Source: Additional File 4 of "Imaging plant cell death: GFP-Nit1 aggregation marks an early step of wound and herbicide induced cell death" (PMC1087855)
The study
The authors wound Arabidopsis seedlings, or treat them with benzonitrile herbicides, and follow GFP markers of different cell compartments by time-lapse confocal microscopy to describe what happens inside the affected cells.

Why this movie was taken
It follows nuclei near a wound in a line without the GFP-Nitrilase 1 fusion used elsewhere in the study. The hypocotyl of an agarose-mounted seedling of nuclear marker line N6 was cut with a razor blade. Green is N6, GFP fused to an HMG-delta protein; it labels the nucleoplasm, probably associates with chromatin, and has a low cytoplasmic background. Red is propidium iodide, present in the medium and largely kept out of living cells, so it reports on plasma membrane integrity; chloroplasts also appear red by autofluorescence. Nuclei of unwounded hypocotyl cells are normally lens-shaped. Confocal Z-series were collected every 2 min, shown as brightest-point projections in the matching figure. Single panel; no clock or scale bar is visible in the frames supplied.

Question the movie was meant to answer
Do the shape, GFP signal or propidium iodide staining of nuclei near a wound change over time, and if so, when and in which cells?

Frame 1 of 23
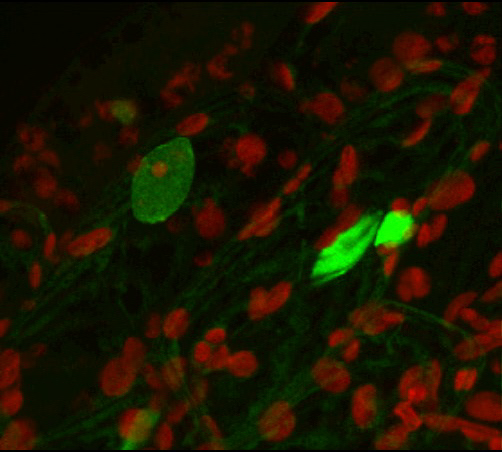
These are Arabidopsis hypocotyl cells close to a razor cut. Each living cell is mostly vacuole, with its nucleus, chloroplasts and a thin layer of cytoplasm pressed against the wall and joined by cytoplasmic strands. GFP-HMG-delta marks the nucleoplasm, and its faint cytoplasmic background traces these strands between the cells' many autofluorescent chloroplasts. An intact plasma membrane largely excludes propidium iodide; once it fails, the dye can reach DNA and RNA, so the movie can test whether nuclei change shape or lose GFP before, with or after loss of membrane integrity.

The nuclei already differ. Two neighbouring nuclei retain strong GFP: one is elongated and tapered, near the normal lens shape though grooved by darker streaks, and the other is compact, with chloroplasts crowded around it. A third nucleus, nearer the wound, is a broad, smooth oval with GFP less than half as strong. It may have swollen and diluted its reporter, but a partly visible nucleus deeper in the tissue is about as weak, so low GFP alone does not mark damage. A small round red body lies in it where GFP is lower. An overlapping plastid would not lower GFP in a brightest-point projection, so this is probably the nucleolus, already holding some dye; the nucleoplasm is not stained, so general membrane failure is not established. Beyond it, dim, fragmented plastids and sparse strands suggest damaged cells and probably the wound side.

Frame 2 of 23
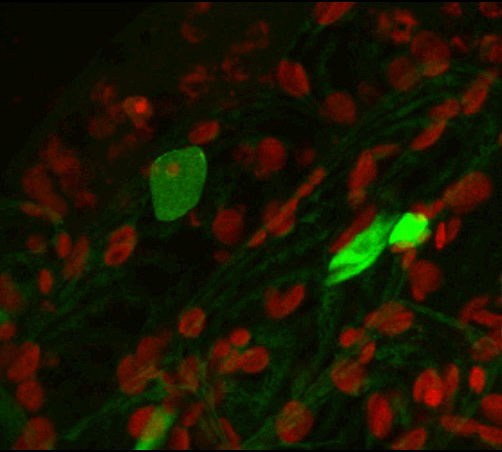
A cell at the wound edge has probably lost its plasma membrane barrier. A small body there, among the fragmented plastids, had weak GFP and now shows mostly red signal with one bright spot. This fits a nucleus taking up propidium iodide, with the RNA-rich nucleolus staining most strongly, while its reporter fades or leaks away. An overlapping plastid moving into view could mimic part of this.

The large pale nucleus just inside this zone has become shorter and blunter but keeps its even GFP, with no general red staining. Its shape is therefore changing without evident dye entry, perhaps as cytoskeletal or osmotic forces on it alter, though rotation could contribute. Its small red body has travelled with it, so it is attached to or inside the nucleus.

Farther in, the tapered nucleus is dimmer toward one end and more deeply cleft at the other, while its compact neighbour stays bright. Neither takes up dye.

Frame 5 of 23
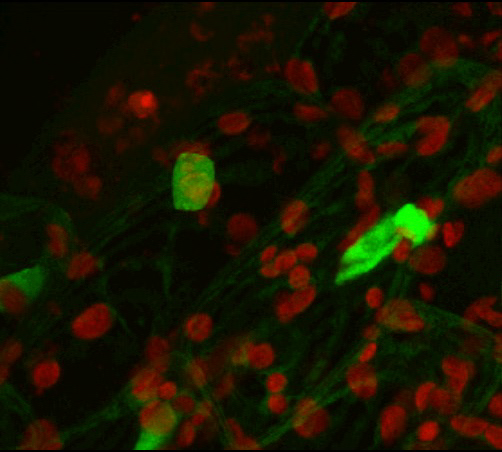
The pale nucleus near the wound is contracting within a cell that still looks alive. Its projected area falls by roughly 40%, length and width shrinking in the same proportion, and its outline becomes boxy. Its GFP brightens by about a third, as if the same reporter were packed into a smaller nucleus, although tilting could contribute. The large patch of red now over it is a chloroplast that first reached its edge and then slid across it, so it is not evidence of propidium iodide entry. The small red body stays in its place in the upper third while that chloroplast passes, so it belongs to the nucleus. Such plastid movement, with cytoplasmic strands rearranging nearby, fits active streaming, probably on actin.

At the wound edge, the small presumed nucleus has lost its visible GFP and stains more strongly, strengthening the case for membrane failure there. Another nucleus farther along the tissue travels into view, moving more than the tissue drift, so it is probably being pulled through its cell.

The tapered nucleus stays cleft and bright around a dark spot, probably its nucleolus. The dimness at its end has not progressed, so it was probably a focus effect rather than GFP loss.

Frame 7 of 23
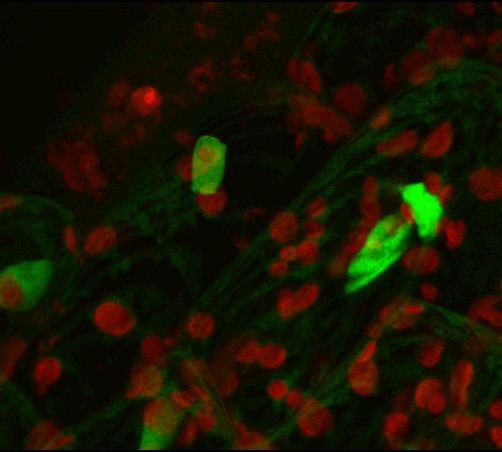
The nuclei of living cells near the cut are being moved and reshaped while their membrane barrier still holds. The compact bright nucleus, blocky until now, stretches and swings away from its tapered neighbour within a single imaging interval, one corner drawn to a point that continues into a thin cytoplasmic strand. A point like that suggests pulling along the strand, probably on actin, since in other work Arabidopsis nuclei can travel parallel to actin bundles (PMC4911103), although turning of the nucleus contributes.

The pale nucleus travels farther than the tissue drift and narrows again, keeping its even GFP. Chloroplasts pass around and over it, while the small round red body holds its place in a local dip in GFP, as a nucleolus would. Overlapping chloroplasts make weak dye entry hard to judge, but its nucleoplasm shows no strong propidium iodide staining. The nucleus farther along the tissue also keeps advancing into view.

The stained, GFP-negative presumed nucleus at the wound edge only drifts with the tissue, as expected if transport has stopped in a dead cell.

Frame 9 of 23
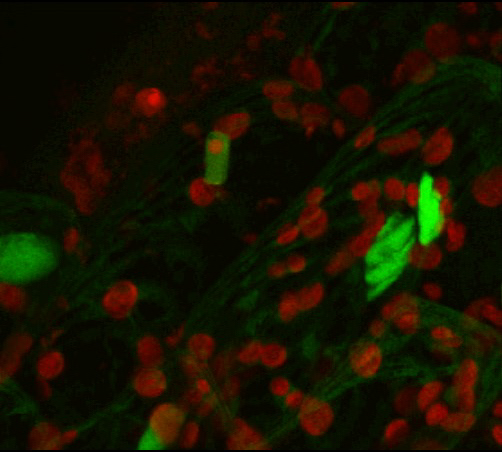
The pale nucleus nearest the wound is probably admitting a little propidium iodide as it starts to lose GFP. By the frame before this one, diffuse red in its nucleoplasm is more than twice its early level while GFP is still full; within the next 2 min GFP falls by about a quarter. The outline shrinks by about a third over the whole interval, so reporter is now being lost or masked rather than packed more tightly. The round body inside it brightens while keeping its place in the upper third, as an RNA-rich nucleolus taking up dye would. Strong contraction thus came before the diffuse dye signal and the GFP loss, and the membrane barrier is probably leaking slowly and partially. Focus or haze from nearby chloroplasts could account for some of this. Chloroplasts around it still shift, so transport may not have stopped if they share its cell.

Farther in, nuclei stay GFP-bright and unstained while being reshaped. The compact nucleus becomes a narrow spindle, probably stretched or turned edge-on, and its neighbour broadens with deeper parallel grooves. The nucleus entering view rounds into a smooth oval as a chloroplast slides off it.

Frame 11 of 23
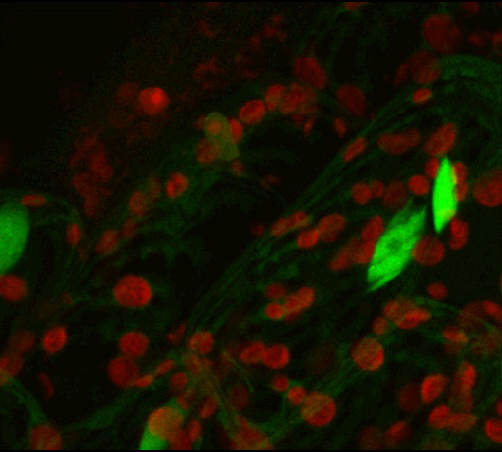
The pale nucleus near the wound loses reporter abruptly, then nearly stops losing it. Its GFP falls by more than a third within the first 2 min and barely changes in the next, while its outline, which had been shrinking, stays about the same size, so packing no longer explains its brightness. Diffuse red in its nucleoplasm dips and recovers, staying about twice its starting level, and its presumed nucleolus dims but stays clearly red. Slow dye entry therefore neither reverses nor builds up. Leakage or breakdown of the reporter could explain the GFP loss; a shift in depth might add to the dimming, but the nuclei farther in do not fade with it.

This nucleus also tilts, bulges around the presumed nucleolus and moves toward the wound-side edge, where chloroplasts regroup in a row. If they share its cell, transport is still running there, which argues against complete membrane collapse.

The nucleus that had been entering view reverses, retreating while its long axis turns. Such two-way travel fits active transport better than passive drift. Farther in, the compact nucleus smooths into a pointed lens and its neighbour's grooves become shallower around its presumed nucleolus. Both stay GFP-bright, so their reshaping is partly reversible, although rotation contributes.

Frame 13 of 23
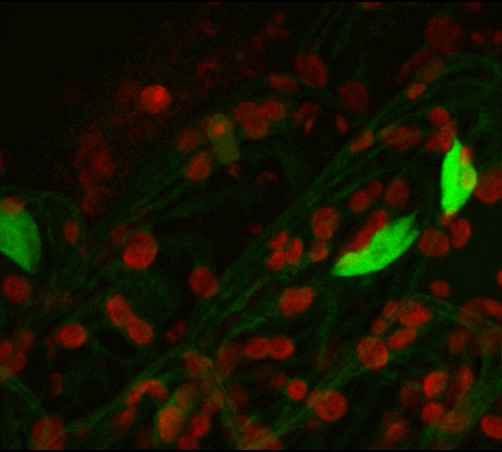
The pale nucleus near the wound settles into a partly leaky state. Its GFP fades slightly further and its shrinkage has nearly stopped. Its diffuse red stays roughly constant, so the nucleoplasm looks redder mainly because GFP is falling rather than because more dye is entering. The compact body within it sharpens and brightens in the same position, as a dye-binding nucleolus would, though the stain is still below that of the dead nucleus at the wound edge. Chloroplasts beside it regroup within minutes, so if they share its cell, transport has outlasted the start of reporter loss.

Farther in, the two bright nuclei keep their GFP and move apart. The grooved one swings and stretches toward the wound side, its leading end becoming smooth and its trailing end splitting into prongs, probably through cytoskeletal pulling plus rotation. Chloroplasts press along its flank and overlap both nuclei, which explains their mixed-signal patches without dye entry. The nucleus that had retreated now advances again with a pointed front, further evidence of two-way transport.

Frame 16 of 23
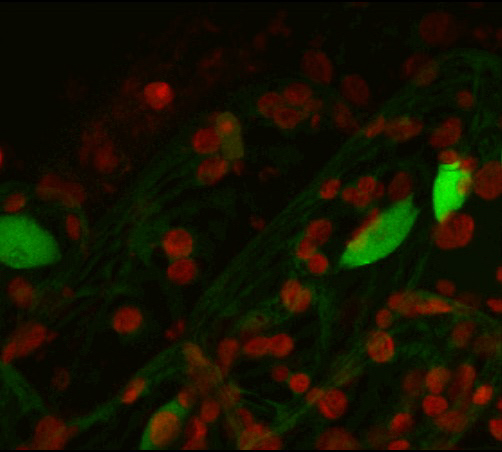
Nuclei in the living cells are still being reshaped, and the changes are partly reversible. The grooved nucleus fills out as its prongs shorten to a small notch, returning close to the normal lens shape with little change in overall width. Its GFP dims evenly by about a quarter without dye entry, more than its neighbour's, probably because the nucleus has flattened or turned to present a thinner face, although some reporter loss is possible. Its bright neighbour stays a smooth spindle, then within the last interval becomes shorter and blunt, with chloroplasts at both ends. A thin dark line crosses its tip; this may be a fold or indentation, because a momentary scanning fault would be largely hidden in a projection of many planes. Farther along the tissue, the nucleus entering view advances and turns, showing a nucleolus-like spot.

The pale nucleus barely changes beyond drift. Its weak GFP holds nearly steady, its diffuse red creeps up a little and its presumed nucleolus does not brighten. The slow, partial dye entry therefore continues without a breakdown. Chloroplasts gather on its wound side while others move away, so transport continues, at least in adjacent cytoplasm.

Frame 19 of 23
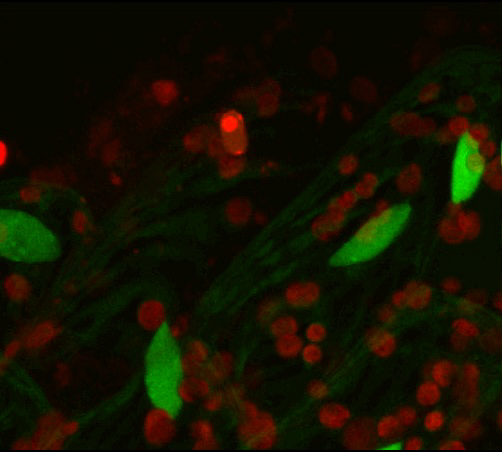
The cell holding the pale nucleus near the wound has now almost certainly lost its plasma membrane barrier. Its presumed nucleolus brightens first, with little change in the nucleoplasm; then within one interval (about 2 min) propidium iodide signal more than doubles through the whole nucleus. The nucleolus, in the same upper-third position, is brightest, as expected where the dye binds concentrated RNA; smaller bright patches at the edge may be condensed chromatin. The slow leak seen earlier has thus become abrupt failure, long after contraction and most of the GFP loss, and without renewed shrinkage; some GFP remains. Chloroplasts beside it change place by several of their own diameters until the frame before the dye jump, so streaming may have lasted nearly to the end, if they share this cell. Another intensely stained body, probably a dead nucleus, is drifting into view along the wound side. The first dead nucleus fades with the plastids around it, probably leaving focus.

Farther in, nuclei exclude dye and keep most of their GFP. The notched nucleus closes its notch and narrows into a lens, while its neighbour lengthens and moves away. A nucleus deeper in the tissue bends around a chloroplast, then travels toward the wound and straightens into a spindle, probably carried by actin-based transport.

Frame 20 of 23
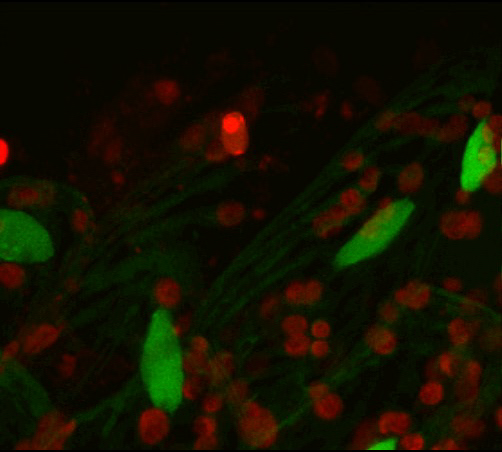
The dying cell keeps taking up propidium iodide after its membrane failed, but more slowly. Over this one interval (about 2 min) the stain in the nucleoplasm of the pale nucleus deepens by about a fifth, less than half the previous step, and the presumed nucleolus stays brightest. Its remaining GFP dips a little further, through leakage, breakdown or masking by the dye. The nucleus keeps its size and moves only with the tissue, as the dead nucleus at the wound edge does. Most dye therefore entered in the earlier jump, and free binding sites are probably becoming fewer. The one large chloroplast still lying across the nearby vacuole moves only about a third of its diameter, and those beside the nucleus fade or shift slightly. If they share its cell, streaming there has nearly stopped, as expected after membrane failure.

Farther in, cells remain intact and motile. One bright nucleus moves away from the chloroplasts at its rear, while the deeper spindle advances toward the wound, broadening and blunting as its leading chloroplast runs ahead. Neither takes up dye or clearly loses GFP, so membrane failure remains confined to individual cells near the cut.

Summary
In these hypocotyl cells, a thin moving cytoplasm carries the nucleus and chloroplasts around a large vacuole, and the plasma membrane keeps propidium iodide out. Times assume 2 min per frame from frame 1, not from the cut. A presumed nucleus at the wound edge became dye-stained and lost most of its GFP within the first 2 min. The next nucleus inward was already broad and pale, with a reddish presumed nucleolus. It contracted to less than a third of its projected area by about 16 min, its GFP at first brightening. Weak diffuse red appeared in it by about 14 min and persisted; its GFP then halved between about 14 and 18 min and declined slowly afterwards. Between about 34 and 36 min dye rose sharply through it, brightest in the presumed nucleolus, and deepened at 38 min as chloroplast movement beside it nearly stopped. Nuclei farther in travelled, turned and changed shape, probably on actin, while excluding dye; a grooved one became a smooth lens. Visible damage was confined to single cells near the cut. Frames 21–23 repeat frame 20, so the record ends at 38 min.

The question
Partly answered: all three properties change, but not together or in every cell. Shape changes in most nuclei, near the cut and farther in (frames 1–20), so it does not by itself predict death, but lasting contraction occurs only in the pale nucleus. Marked GFP loss with propidium iodide staining occurs only next to the wound: in the edge nucleus by frame 2, and in the pale nucleus as contraction (frames 1–9), weak red (from about frame 8), GFP loss (mostly frames 8–10) and a dye surge (frames 18–19). Its main GFP loss thus preceded the surge by about 16–20 min, but not the first weak red. In the study's herbicide movie, nuclei also lose GFP before they stain, but do not contract. Only one nucleus here shows the whole sequence, there is no unwounded control, and rotation and focus affect apparent shape and brightness.

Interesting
1. The pale nucleus lost GFP abruptly, long before the dye surge but just after weak red appeared. A small membrane leak may have come first, and the reporter may then have left the nucleus, been degraded, or been quenched by acidification. Chloroplasts beside it kept streaming, which argues against early vacuole rupture if they share its cell. The order of GFP loss and surge is fairly certain; the weak red and the cause are not. Test: image a pH sensor, a tonoplast marker and a pH-insensitive nuclear reporter together.

2. The grooved nucleus had parallel clefts that disappeared by frames 16–20 without dye entry, although its GFP dimmed by over a third after frame 12. Actin bundles or cytoplasmic strands may have indented it, and then released it. Smoothing is clear, though rotation contributes; the mechanism is a guess. Test: image actin and the nuclear envelope in 3D, with latrunculin or myosin mutants.

3. Surviving nuclei move in close contact with chloroplasts, and one bent around a chloroplast before travelling toward the wound. In Arabidopsis leaf cells, attached plastids move nuclei away from strong blue light, and nuclei can also move along actin bundles without them (PMC4911103), so the imaging light itself might drive some movement. Proximity is clear, attachment uncertain, and wound-directed movement rests on one nucleus. Test: track many nuclei and plastids in wounded and unwounded seedlings, with and without actin inhibitors, at different light doses.

